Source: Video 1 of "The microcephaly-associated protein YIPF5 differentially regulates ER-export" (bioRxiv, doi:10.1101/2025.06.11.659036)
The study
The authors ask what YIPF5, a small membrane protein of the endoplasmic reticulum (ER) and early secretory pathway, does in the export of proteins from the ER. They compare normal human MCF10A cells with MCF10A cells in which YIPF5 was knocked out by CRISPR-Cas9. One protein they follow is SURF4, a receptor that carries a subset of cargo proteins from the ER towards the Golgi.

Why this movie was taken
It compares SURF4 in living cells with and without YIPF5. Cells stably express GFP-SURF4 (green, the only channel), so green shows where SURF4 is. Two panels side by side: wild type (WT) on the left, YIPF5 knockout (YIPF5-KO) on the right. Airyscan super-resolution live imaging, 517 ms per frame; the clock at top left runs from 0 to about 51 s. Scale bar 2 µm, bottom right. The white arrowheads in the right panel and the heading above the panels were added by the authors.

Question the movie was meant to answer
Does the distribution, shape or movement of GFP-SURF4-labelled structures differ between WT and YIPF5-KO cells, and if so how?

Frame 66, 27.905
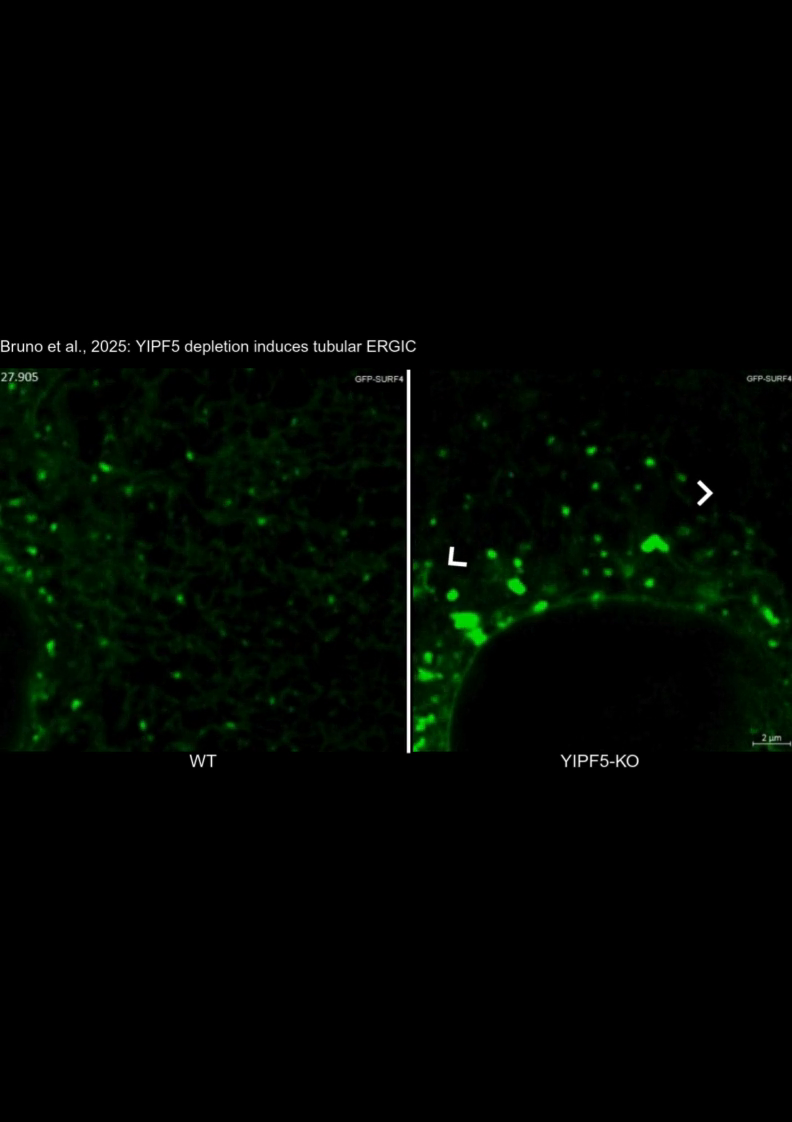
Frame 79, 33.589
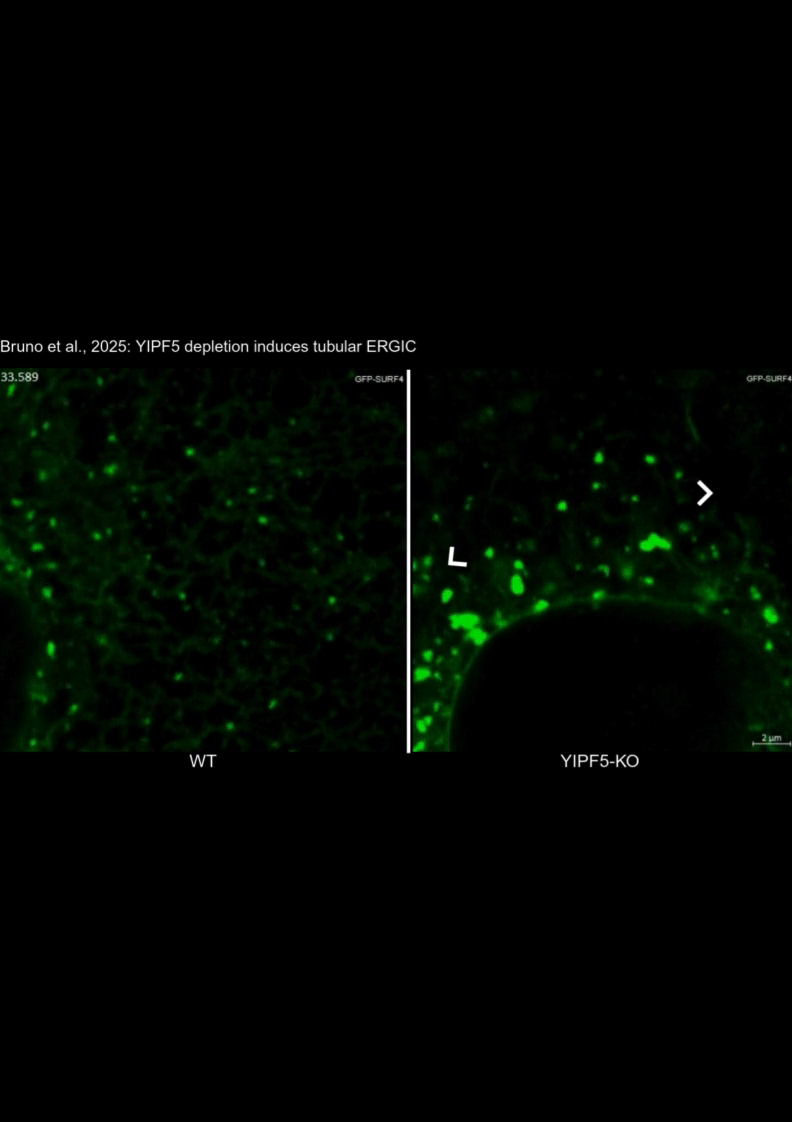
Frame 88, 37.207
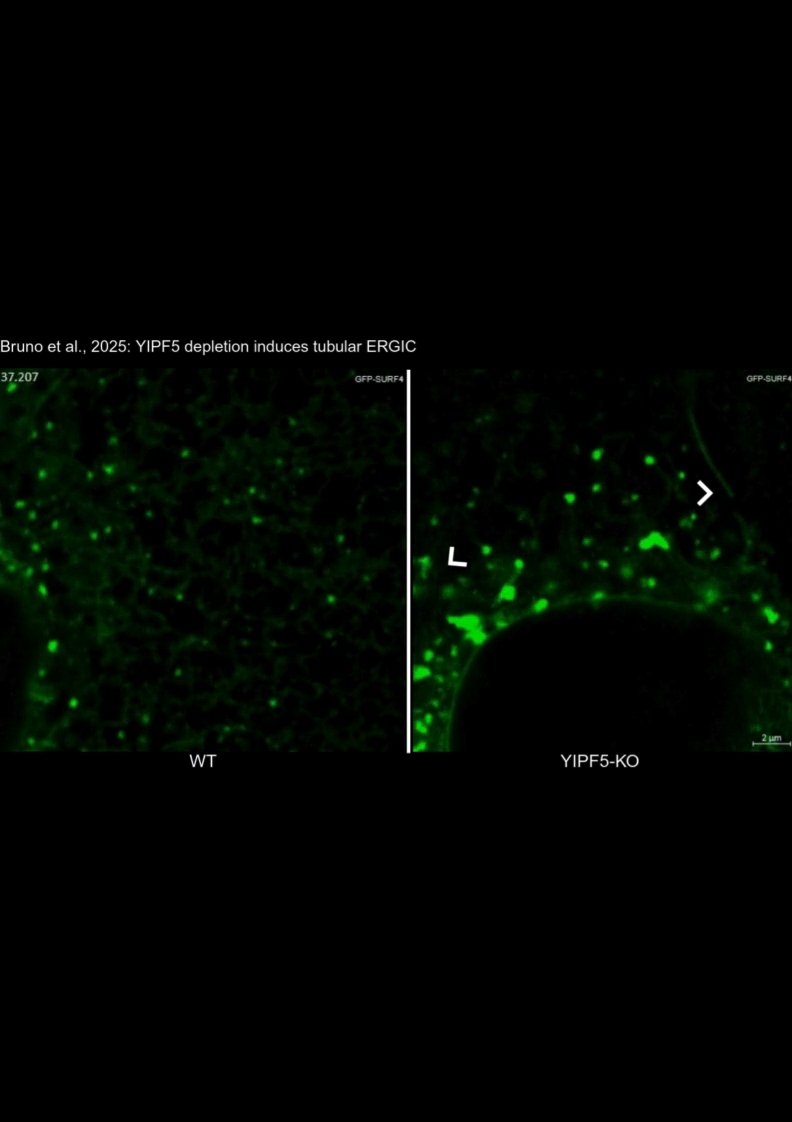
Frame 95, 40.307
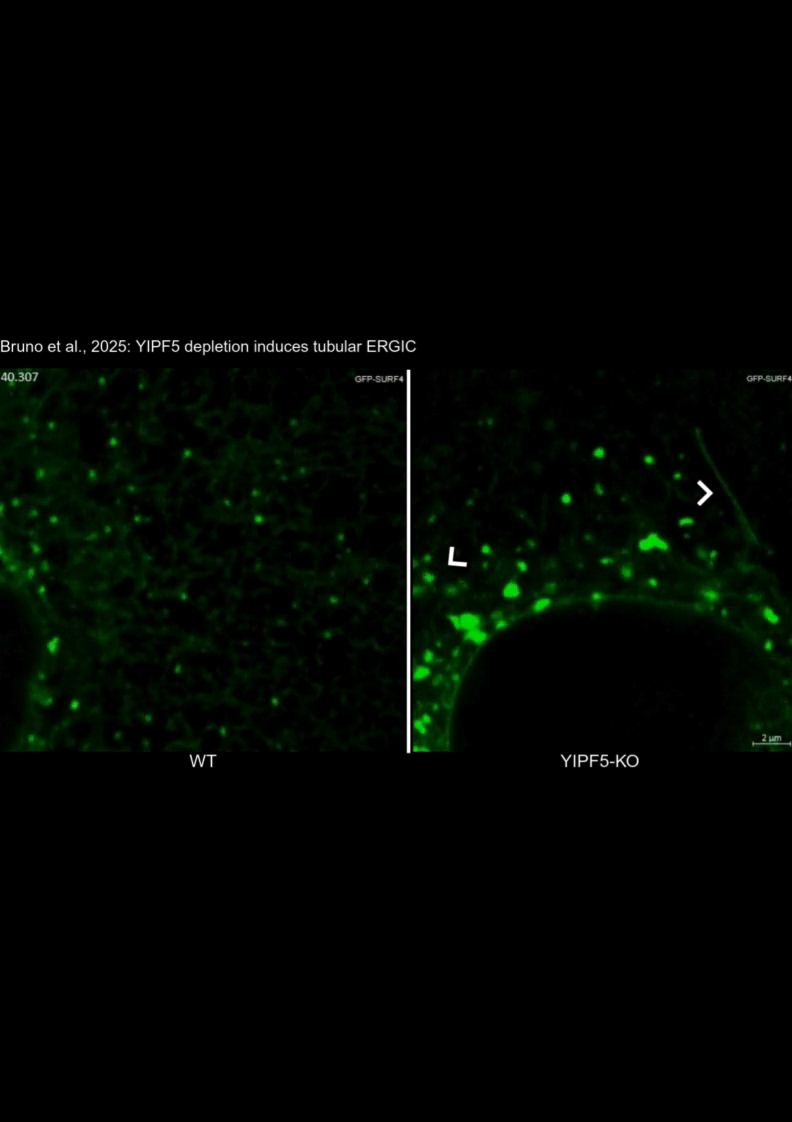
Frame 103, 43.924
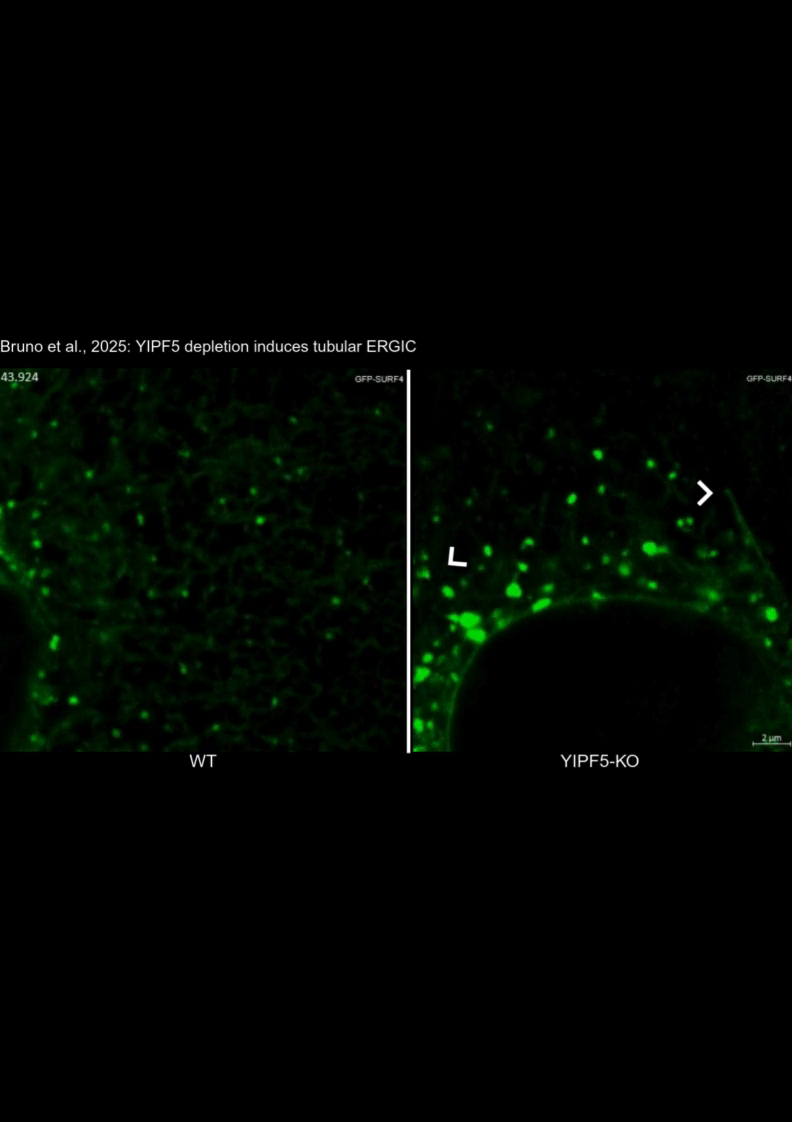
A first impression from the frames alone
A roughly 7 µm SURF4 tubule glides inward as one unit with a free trailing end. Frames: a faint tubule enters from the field edge, pauses, then slides inward from about 33 s. Its trailing end comes into view from about 38 s and follows the front along the same curved-then-straight path at about 1 µm/s, without visible branching or shortening. No tubule like it is seen in WT. The background expects tubular ERGIC but does not say whether tubules are tethered extensions or detached carriers. SURF4-marked tubular ERGIC is known in cells with YIPF5 [PMC13601593], so tubules themselves are not new; the free trailing end and the length are the points of interest. Inference: a motor-driven detached carrier, perhaps unusually long because fission is inefficient without YIPF5.

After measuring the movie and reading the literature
Long SURF4 tubule travels inward, then breaks up
In one cell lacking YIPF5, one thin SURF4-labelled membrane tube about 7 µm long moved inward at about 1 µm per second with its rear end apparently free, then stalled and seemed to break up; the paper already says that such long tubes detach and move towards the Golgi.

One tubule in one knockout cell is the whole basis of this report. Whether it slides bodily is not proven: texture inside it did not move at 1 µm/s (correlation 0.08 there, peak 0.28 near 0.25 µm/s). Compressed video makes that test weak, but it counts against.

The tubule itself is real. In the YIPF5-knockout panel a thin SURF4-labelled tube enters from the top edge at about 29 s, pauses, and from about 33 s runs towards the nuclear side. With 20 repeated frames removed, a kymograph shows a slanted band with two parallel edges. The front moves at 0.97±0.04 µm/s and the rear, later, at 0.93±0.03 µm/s, about 6.5-7 µm apart. A second kymograph, by eye, puts the front at about 0.9 µm/s while the rear moves. Drift is 0.3 px or less. The rear end looks free from about 38.5 s, in one optical section.

The first account stops too soon. At about 44 s the rear stalls for 4 s. Between frames 105 and 106 the stretch beyond a pre-existing SURF4 node vanishes within half a second. From frame 113 the stalled part breaks: a fragment stays and a spot runs on along the same line. Scission and loss of focus are about equally likely for the first loss. The event gives no support to a fission defect.

Comparison is thin. The detector finds no tube over 3 µm in the 1 WT cell, where dense ER could hide one. Of 2 other knockout movies, Video 2 has long tubes, some with both ends in view, but at about 3.5 s per unique frame gliding cannot be followed; Video 3 has none over 3 µm.

Best reading: a detached, extended ER-export carrier (about 0.65). Microtubule track, motor and compartment were not labelled. Rivals are an ER tubule that fuses ahead and retracts behind (the front does meet a faint strand at frames 88-93), and growth ahead with withdrawal behind, or a tube crossing the focal plane.

The paper makes the central point already: tubules from ER exit sites, ERGIC-53 and RAB1b positive, 'after scission, moved towards the Golgi' as 'extended ER-export transport carriers'; Fig. 4a shows one still attached. Long RAB1 carriers are known elsewhere, and the main SURF4 tubule paper could not be opened. What is left is a measured speed and an apparent break-up, each seen once.

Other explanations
1) ER tubule whose front fuses with the network and whose loosened rear retracts: about 0.15. For: GFP-SURF4 also labels ER; the front meets a faint existing strand and node at frames 88-93; the paper reports an altered ER network. Against: the front continues past the node; nearby peripheral KO signal is dimmer (95th percentile about 10 grey levels against 24-35), though WT ER ridges reach 17-25 and display scaling is unknown.
2) Growth at the front with withdrawal at the rear, or a tube passing through the optical section: about 0.13. For: slow or static texture, hazy outer end, sudden loss of the front part. Against: sharp ends at similar speeds with steady width and brightness.
3) Retrograde or post-Golgi tubule: about 0.06. Moves to the nuclear side, but no Golgi marker.
4) Drift, repeats or compression making the whole event: about 0.01.

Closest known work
Nearest: the source preprint 10.1101/2025.06.11.659036 (opened). Same cells, same claim of detached extended carriers moving to the Golgi. Left as new: end speeds for one tubule, its stall and apparent break-up.
PMC13601593 (opened; ERGIC review): SURF4-marked tubular ERGIC with pronounced dynamics in cells not lacking YIPF5, citing Yan et al. 2022; no free-end detail in the passages read.
PMC8750537 (opened): unusually long motile RAB1/GM130-positive ER-to-Golgi carriers after Arp2/3 inhibition, with carrier length set against motion and pauses; different marker and cause.
PMC4021352 (not opened, abstract opening seen): motors govern motility and shape of ER-to-Golgi carriers.
Yan et al. 2022, PMC8891076 (tried, not in the open collection): probably the nearest work on moving long SURF4 tubules; its values are unchecked, so priority cannot be judged. Preprint says those are ERGIC-53 negative.
Du et al. 2024, PMC11457499 (tried, not open).

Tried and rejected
Drift and frame splicing as cause: rejected. Texture tracking: came out against sliding at 1 µm/s, weak, no control. Automatic front fit was capped at 8.1 µm by the pre-existing node, so later front positions are by eye from a second kymograph. The script's fit of the first entry failed for too few points. The tubule-peak value in a check was the arrowhead and is discarded. Detector: KO panel 93 detections over 1.5 µm, 21 over 3 µm, nearly all from this tubule; WT 18 and 0. Its positive control is this tubule; denser WT ER may hide faint ones. Inefficient fission: not supported.

